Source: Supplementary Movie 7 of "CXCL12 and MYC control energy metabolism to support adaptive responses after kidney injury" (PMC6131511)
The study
The authors use a two-photon laser to destroy a stretch of the pronephric duct (embryonic kidney tubule) in living zebrafish embryos, film the response, and test which genes matter, among them the chemokine receptor gene cxcr4b.

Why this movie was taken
To follow Cxcr4b in the living embryo after laser ablation at about 48 hours post fertilization. The fish carry cxcr4b:cxcr4b-TagRFP-sfGFP (tagged receptor under its own promoter) and cdh17:GFP (marks the tubule). Only the red channel is shown, reporting mature tagged Cxcr4b; the green tubule is not displayed, so the duct outline and wound edges cannot be seen directly. Single panel, confocal; by the methods, time-lapse movies are maximum Z-projections with the head side to the left. Printed clock 0 to 184 min over 24 frames, about 8 min apart; whether 0 min is the exact moment of injury is not stated. Scale bar 20 µm.

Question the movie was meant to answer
Does the red Cxcr4b reporter signal change over time after a laser injury of the duct, and if so, where and when?

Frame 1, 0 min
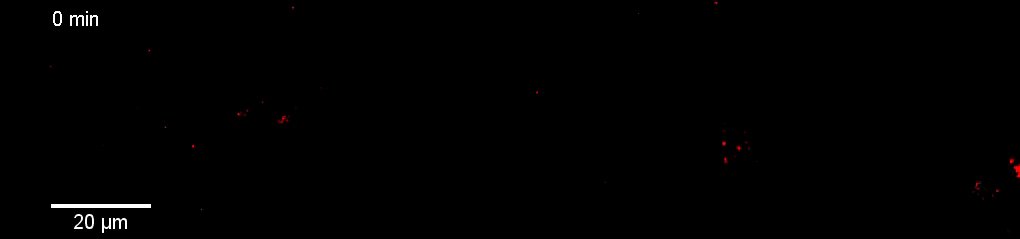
The pronephric duct is a single-layered epithelial tube that carries filtrate and recovers solutes on its way toward the cloaca. Its cells are held together by junctions, so laser ablation breaks both the barrier and the flow path, and surviving neighbours must close the gap. Cxcr4b is a G-protein-coupled receptor for the chemokine Cxcl12. In other zebrafish tissues, such as the lateral line primordium, it guides collective migration and is internalized after binding ligand. Here the tagged receptor is made from cxcr4b's own regulatory sequences, so the movie tests whether cells along the injured duct accumulate it. TagRFP matures in about 100 min against about 6 min for sfGFP [PMC4725204], so this channel favours older receptor and will lag behind new synthesis.

At 0 min mature Cxcr4b is scarce. It appears only as small puncta, in a faint group toward the head, another toward the tail, and a brighter patch at the tail-side limit of the field, with a long, nearly empty stretch between. The same recording shown with cdh17:GFP (Supplementary Movie 6) identifies that stretch as the wound: the duct is interrupted for about 77 µm, with only dim remains of ablated cells inside, and the two faint groups lie within roughly 10 µm of the cut ends. No continuous cell outlines are visible, so the puncta are probably receptor in endosomes or lysosomes, where TagRFP can persist, though autofluorescence could contribute to isolated specks.

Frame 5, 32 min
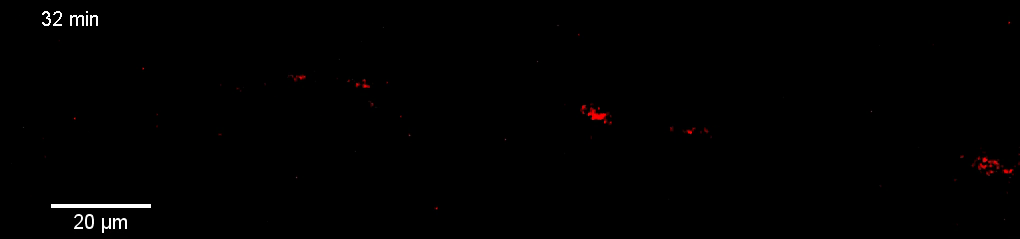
The surviving duct cells close in from both sides of the injury, carrying receptor-containing vesicles with them. The two head-side clusters shift about 11 to 16 µm tailward over 32 min. On the tail side, the leading cluster, first clear at 8 min, moves about 13 µm headward by 32 min, while the tail-most cluster stays nearly in place, which argues against drift of the whole embryo. With cdh17:GFP shown (Supplementary Movie 6, same recording), each cut end advances about 19 µm and the wound halves, from about 77 to 39 µm. A dark space behind the head-side end, probably the lumen, swells, as if filtrate were already dammed behind a closed tip.

Mature Cxcr4b rises only modestly, roughly twofold between 0 and 32 min in scattered puncta. A large patch flares on the tail side at 8 min and breaks into puncta by 16 min. The tail-most cluster and the cdh17 label are also brighter at 8 min, so a change in depth or focus probably contributes. The jump is too brief for new synthesis plus TagRFP maturation and is not a lasting induction.

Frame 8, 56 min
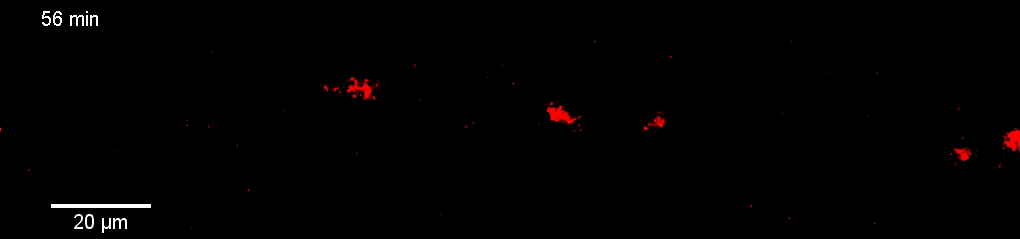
The duct cells keep closing the wound from both sides, the tail side somewhat faster. The tail-side receptor clusters move headward together, the leading one by about 7 µm, the next by about 8 and the tail-most by 5–6, as expected if junctions pass the leaders' pull backward through a connected sheet. On the head side the front of the receptor cluster gains only 1–2 µm while a trailing group closes up behind it, but this understates the cells. With cdh17:GFP shown (Supplementary Movie 6, same recording), the head-side cut end advances about 5 µm and then stalls from 48 min, running some 8 µm ahead of its receptor cluster, while the tail-side end gains about 8 µm. The wound narrows from about 39 to 25 µm.

Mature Cxcr4b is stronger on both sides at 48 and 56 min, when the total signal is nearly three times that at 32 min, and another bright patch emerges at the tail-side limit. The leading tail-side cluster nearly vanishes at 40 min and returns by 48, so its changes partly reflect depth or sampling. The head-side gain is larger, possibly vesicles pooling or previously made receptor maturing. It is a candidate rise, not yet proof of injury-induced expression.

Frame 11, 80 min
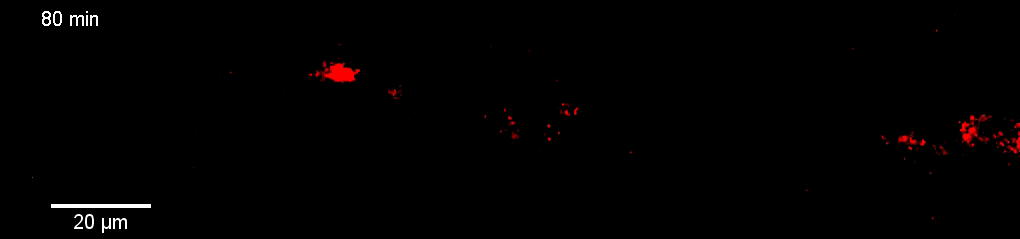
Closure of the wound slows, although the tail-side receptor moves farther headward than before. The leading Cxcr4b cluster travels about 10 µm in 24 min and the second about 17 µm, closing on the leader, so vesicles or cells bunch near the front. Much of this is a shift shared by the whole region, most likely embryo drift: with cdh17:GFP shown (Supplementary Movie 6, same recording), the head-side cut end moves about 7 µm headward in the same interval, mostly in the same two steps (56–64 and 72–80 min) as the tissue far behind the tail-side front. The tail-side end moves about 13 µm, so the wound narrows by only 5–6 µm, from about 25 to 20 µm, against 13 µm in the preceding 24 min. The small group of puncta that appears tailward of the head-side cluster at 80 min lies just outside the labelled duct, so it is probably debris or another cell rather than an advancing edge.

Mature Cxcr4b is redistributing rather than clearly rising; total signal grows by only about a tenth. The head-side cluster compacts and brightens by 80 min, while the leading tail-side clusters break into faint puncta. More receptor appears near the tail-side limit, but partly because cells carry it into the field, so this is weak evidence for induction.

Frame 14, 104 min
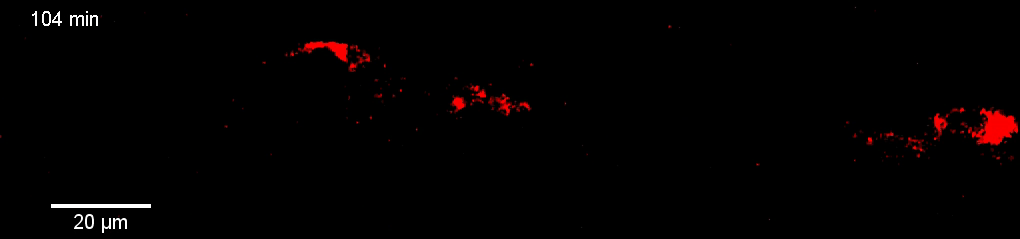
The duct keeps closing slowly, now almost entirely from the tail side. A headward shift of about 3–5 µm from 80 to 88 min is shared by both sides, so much of it is probably drift. The tail-side end then gains about 3 µm by 104 min while the head-side end stays put. The head-side Cxcr4b cluster spreads from about 10 to 17 µm into a curved band, but not because its cells reach into the wound. With cdh17:GFP shown (Supplementary Movie 6, same recording), the band lies in the wall over a rounded, swollen space behind the head-side tip, probably the lumen distended by trapped filtrate, and the loose puncta ahead of it mostly lie outside the strongly labelled wall. The wound itself narrows from about 20 to 15 µm.

Mature Cxcr4b now makes a stronger case for accumulation, with total signal doubling in 24 min. Near the tail-side limit, scattered puncta fill into a dense patch that grows at every step, including from 96 to 104 min when it hardly moves, so carriage into the field cannot explain it all. The leading group also becomes denser, while clusters between them stay punctate. This could be receptor made earlier and now maturing, or vesicles pooling. The patch lies about 100 µm behind the front, so any rise is not confined to the wound edge.

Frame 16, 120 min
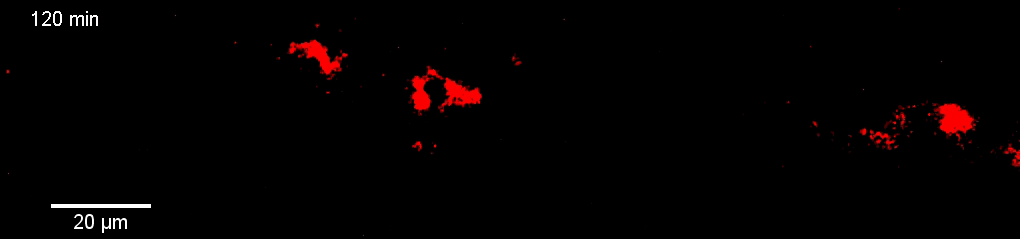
The tail-side duct cells continue into the injury as a group. The leading Cxcr4b cluster and the dense patch far behind it each travel about 8 µm headward, keeping their spacing. Embryo drift may account for some 3–4 µm of the later movement, since the head-side cluster slips too, but not for the earlier step, when that cluster barely moved. The head-side cluster compacts into the corner of its cut end and the faint puncta ahead of it mostly fade. The dense clusters remain about 12–13 µm apart, and with cdh17:GFP shown (Supplementary Movie 6, same recording) the duct is still open across about 11 µm, so it has not yet closed.

Mature Cxcr4b rises most at the front: scattered puncta become two dense bodies by 112 min, which by 120 min partly surround a receptor-free space of about 4 µm, possibly a nucleus or vacuole. Both lie inside cells at the tail-side cut edge, so receptor is now concentrated in the leading cells. The rise persists, but its speed favours vesicle pooling, cells shifting in depth or maturation of earlier-made receptor over new synthesis. The rear patch, now fully in view, stops growing, while more receptor enters behind it.

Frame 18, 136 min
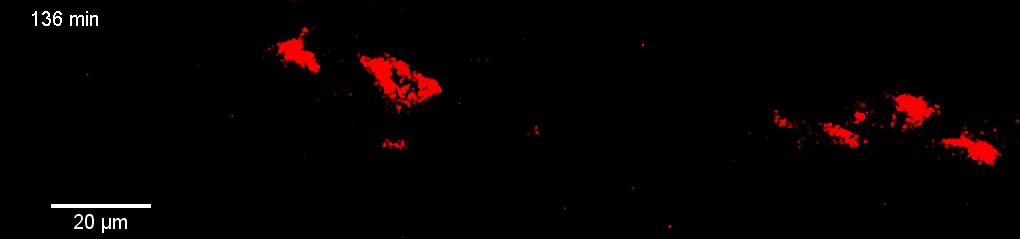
The tail-side duct cells probably continue headward as a coherent group, covering about 2 µm by 128 min and another 6–7 µm by 136 min. The leading Cxcr4b cluster stays about 100 µm ahead of the dense rear patch. The head-side cluster also slips about 4 µm in the second step, so more than half of that movement may be embryo drift. Drift cannot explain the gap narrowing from about 13 to 8 µm, though part of this comes from the leading cluster spreading headward. Closure is still not shown.

At the front, the two dense bodies break into puncta and then join into one mesh-like cluster around several smaller receptor-free spaces. This weakens my single nucleus or vacuole reading and fits vesicles packing around organelles or cells overlapping in projection.

Mature Cxcr4b remains high at the front and strengthens behind it: intermediate puncta condense, and puncta ahead of the newly entering tail-most cluster become a continuous strand. Accumulation therefore looks widespread, but pooling remains as plausible as induction.

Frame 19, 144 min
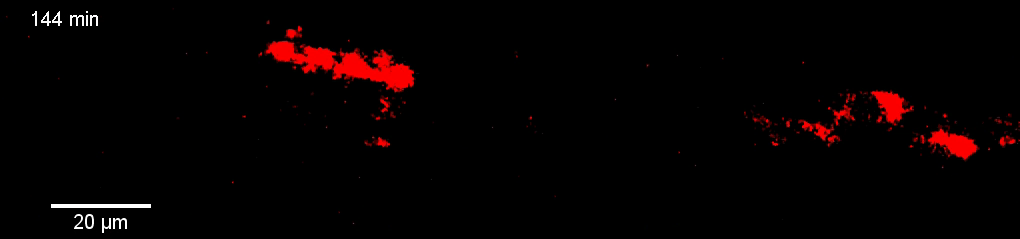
The duct cells on the two sides meet. The receptor-poor gap, about 8 µm at 136 min, is essentially gone, and mature Cxcr4b forms a nearly continuous band about 30 µm long running along the duct axis. Drift can move both sides together but cannot bridge them. With cdh17:GFP shown (Supplementary Movie 6, same recording), the contact is real but partial: a bridge of duct cells spans the wound along one margin only, under the Cxcr4b band, while an opening about 10 µm wide remains between the cut ends at the other margin. Closure therefore starts as a narrow, receptor-rich link rather than as a whole ring. Which side supplied the bridging body is unclear, and neither sealed junctions nor a continuous lumen can be judged.

The front cluster loses its mesh of receptor-free spaces and becomes a narrower row of dense bodies, as if cells were elongating across the bridge, or vesicles were regrouping. Farther back, the dense patch shrinks to an arc beside a receptor-poor space, and the strand ahead of the tail-most cluster shortens. Cxcr4b is therefore most prominent at the meeting point, probably through redistribution rather than new synthesis within 8 min.

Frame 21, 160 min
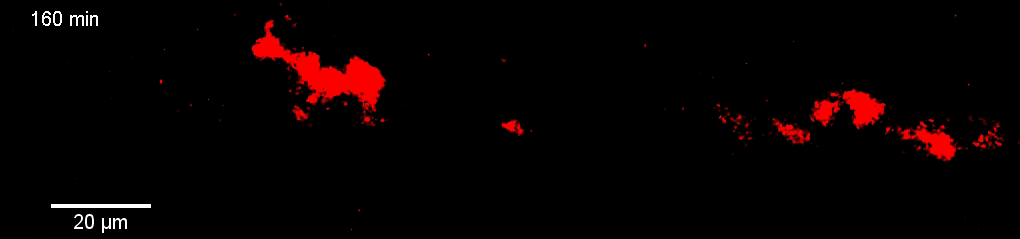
The duct cells turn the first narrow contact into a full-width join. The Cxcr4b band stays continuous and becomes denser, its separate bodies fusing and its tailward part thickening, while it shortens from about 30 to 27 µm as the cells pack together. With cdh17:GFP shown (Supplementary Movie 6, same recording), the opening left at one margin shrinks from about 10 µm to 6–7 µm at 152 min and is filled by 160 min, so tissue spans the whole former wound, though sealed junctions and a continuous lumen remain unproven. The later headward slip, about 4 µm at the head-side end and 5 µm farther back, is mostly shared and probably embryo drift.

A small Cxcr4b cluster also appears about 23 µm behind the band by 152 min. It sits in a pocket at the duct margin that is almost free of cdh17:GFP, so it may belong to another cell, possibly a leukocyte, since zebrafish neutrophils express cxcr4b strongly [PMC6684839], or to a duct cell that has lost the marker. The rear patch regains a broad arch around its receptor-poor space. Sustained thickening at the join strengthens the case for accumulation, perhaps of earlier-made receptor maturing, but pooling within saturated signal remains possible.

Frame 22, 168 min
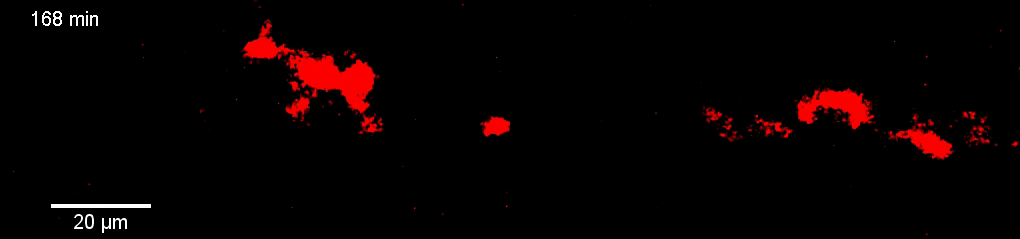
The duct cells hold their join without clear further advance. The band of mature Cxcr4b there stays nearly the same length and its ends slip no more than about 2 µm headward; the tail-most cluster also moves only about 1 µm, as expected from slight drift. The small cluster behind the band moves 3–4 µm and becomes denser, but it occupies a pocket at the duct margin with little cdh17:GFP (Supplementary Movie 6, same recording), so it may be another cell and does not report tail-side duct migration. Within the band, the receptor link to its head-side body thins to a narrow, punctate neck. The duct tissue itself stays continuous there, so this is receptor moving within or between joined cells rather than the contact giving way.

In the rear patch, two dense bodies fuse into one continuous arch, and its receptor-poor space widens from about 4 to 7 µm. That size would suit vesicles curving around a nucleus, though a gap between cells is possible. The puncta ahead of the arch loosen, which favours local redistribution over a general rise in this interval.

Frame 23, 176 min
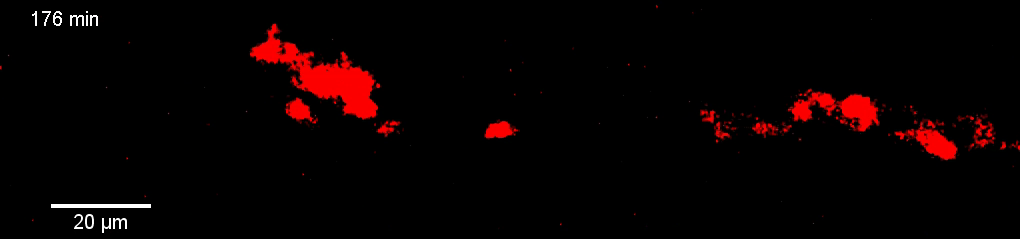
The duct cells have probably paused while receptor at their join becomes more continuous. The head-side end of the Cxcr4b band, the small cluster behind it and the tail-most cluster all shift about 1–2 µm tailward, so this is probably slight drift or tissue relaxation.

Within the band, the punctate neck fills in as a second receptor-rich body forms beside the head-side one, and the tailward bodies merge into a broader mass. Beside the band, loose puncta condense into one compact body about 5 µm across. With cdh17:GFP shown (Supplementary Movie 6, same recording), this body lies inside the joined duct, toward the margin where the last opening closed. Cells pressing together or vesicles fusing could do this, but sealed junctions remain unproven.

In the rear patch, the arch breaks into one dense body and a thin, patchy arc, which weakens my reading of vesicles curving around a nucleus. Mature Cxcr4b stays high at the join, but this interval mainly shows regrouping.

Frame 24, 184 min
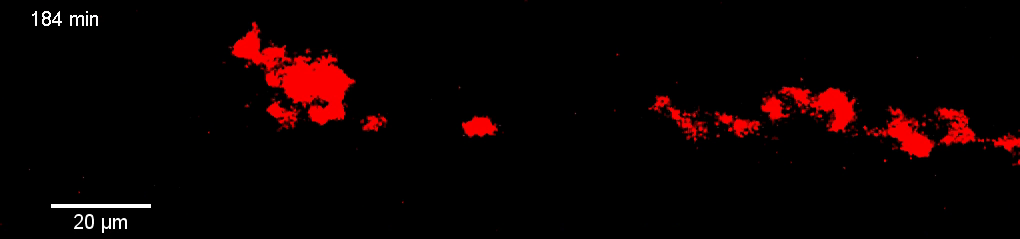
The duct cells hold their join while the whole region slips headward. The head-side end of the band, the small cluster behind it, the rear patch and the tail-most cluster all shift about 3–5 µm together, so most of this is probably embryo drift. The band remains about 25 µm long, so closing movement has not resumed.

The largest change is well behind the join, where total mature Cxcr4b rises by about half in 8 min, against about 15% at the join. The string of puncta ahead of the rear patch grows denser and reaches about 5 µm beyond the shared shift, possibly as cells extend or vesicles spread forward, and the tail-most clusters broaden. So sudden a gain must partly be cells shifting in depth. At the join, receptor fills a broader central mass whose tailward part curls around a small receptor-poor space. The compact body beside it loosens into puncta again, so it was not stable vesicle fusion.

Compared with 0 min, mature Cxcr4b is far more extensive at the join and behind it, while background specks have not increased, so display gain does not explain it. That supports accumulation after injury. Without an uninjured control induction by the wound is not shown, and although the duct is continuous with cdh17:GFP displayed (Supplementary Movie 6), a sealed, open tubule is not.

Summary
The pronephric duct is an epithelial tube, so ablation breaks both its barrier and its flow path, and surviving cells must close the gap. Cxcr4b is a receptor for the chemokine Cxcl12. Its slow-maturing TagRFP tag (about 100 min [PMC4725204]) reports older receptor, here mostly in puncta and clumps that are probably intracellular.

At 0 min mature Cxcr4b was sparse. The same recording with cdh17:GFP (Supplementary Movie 6) shows that the receptor-poor stretch was the wound. It narrowed from about 77 µm to 39 by 32 min and 25 by 56 min, with both cut ends advancing, then more slowly, mainly from the tail side, to about 20 µm at 80 min and 11 µm at 120 min. Cxcr4b became denser on the head side by 48–80 min, in the rear patch by 104 min and in the tail-side leading cells by 112–120 min. At 144 min a receptor-rich bridge joined the two sides along one margin; the remaining opening closed by 160 min, and the Cxcr4b mass there thickened to 184 min. The duct was then continuous, but neither sealed junctions nor an open lumen was shown.

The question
The movie answers this largely. The mature Cxcr4b signal rises strongly after injury: small puncta at 0 min become dense clusters by 136 min and a large mass at the join by 160–184 min. Almost all of it lies within the duct, and background specks do not increase, so display gain does not explain it. The rise is uneven: the head-side end strengthens first, the tail-side leading cells later, and clusters about 100 µm behind them also strengthen, so it is not confined to the wound edge. A brief flare at 8 min was not a lasting rise.

It does not show that injury caused the rise. There is no uninjured control for this reporter, and the ablation time is unstated. Cells entering the field, depth changes, vesicle pooling and saturation also contribute. Because TagRFP matures slowly, the timing of new synthesis is unknown.

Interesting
First, Cxcr4b stays in clumps rather than outlining cells. This could mean ligand-driven internalization, or simply TagRFP persisting in lysosomes. I am moderately confident it is intracellular, but unsure why. Membrane and endosome markers, loss of Cxcl12, and sfGFP/TagRFP ratios in fish without cdh17:GFP would test it.

Second, from 80 to 184 min the duct tissue on the head side moved about 12 µm headward and that far behind the tail-side front about 23 µm. The two sides shift, and sometimes reverse, in the same steps, which points to embryo drift, but the tail side gains some 11 µm more, which drift cannot give. Uninjured pronephric cells also migrate headward, at 6–7 µm per hour [PMC3399848], close to the head-side rate, so repair may build on that movement. My confidence is low. Tracking nuclei against somites, with and without ablation, and in cxcr4b mutants, would separate these.

Third, accumulation is patchy, with receptor-poor stretches between clusters, and a few receptor-bearing bodies lie outside the duct or in a cdh17-poor pocket at its margin. Duct cells may respond differently to stretch or a spreading signal, while the odd bodies could be debris or leukocytes, since neutrophils express cxcr4b [PMC6684839]. The patchiness is clear, its cause is not. Leukocyte markers with cxcr4b transcript imaging would help.

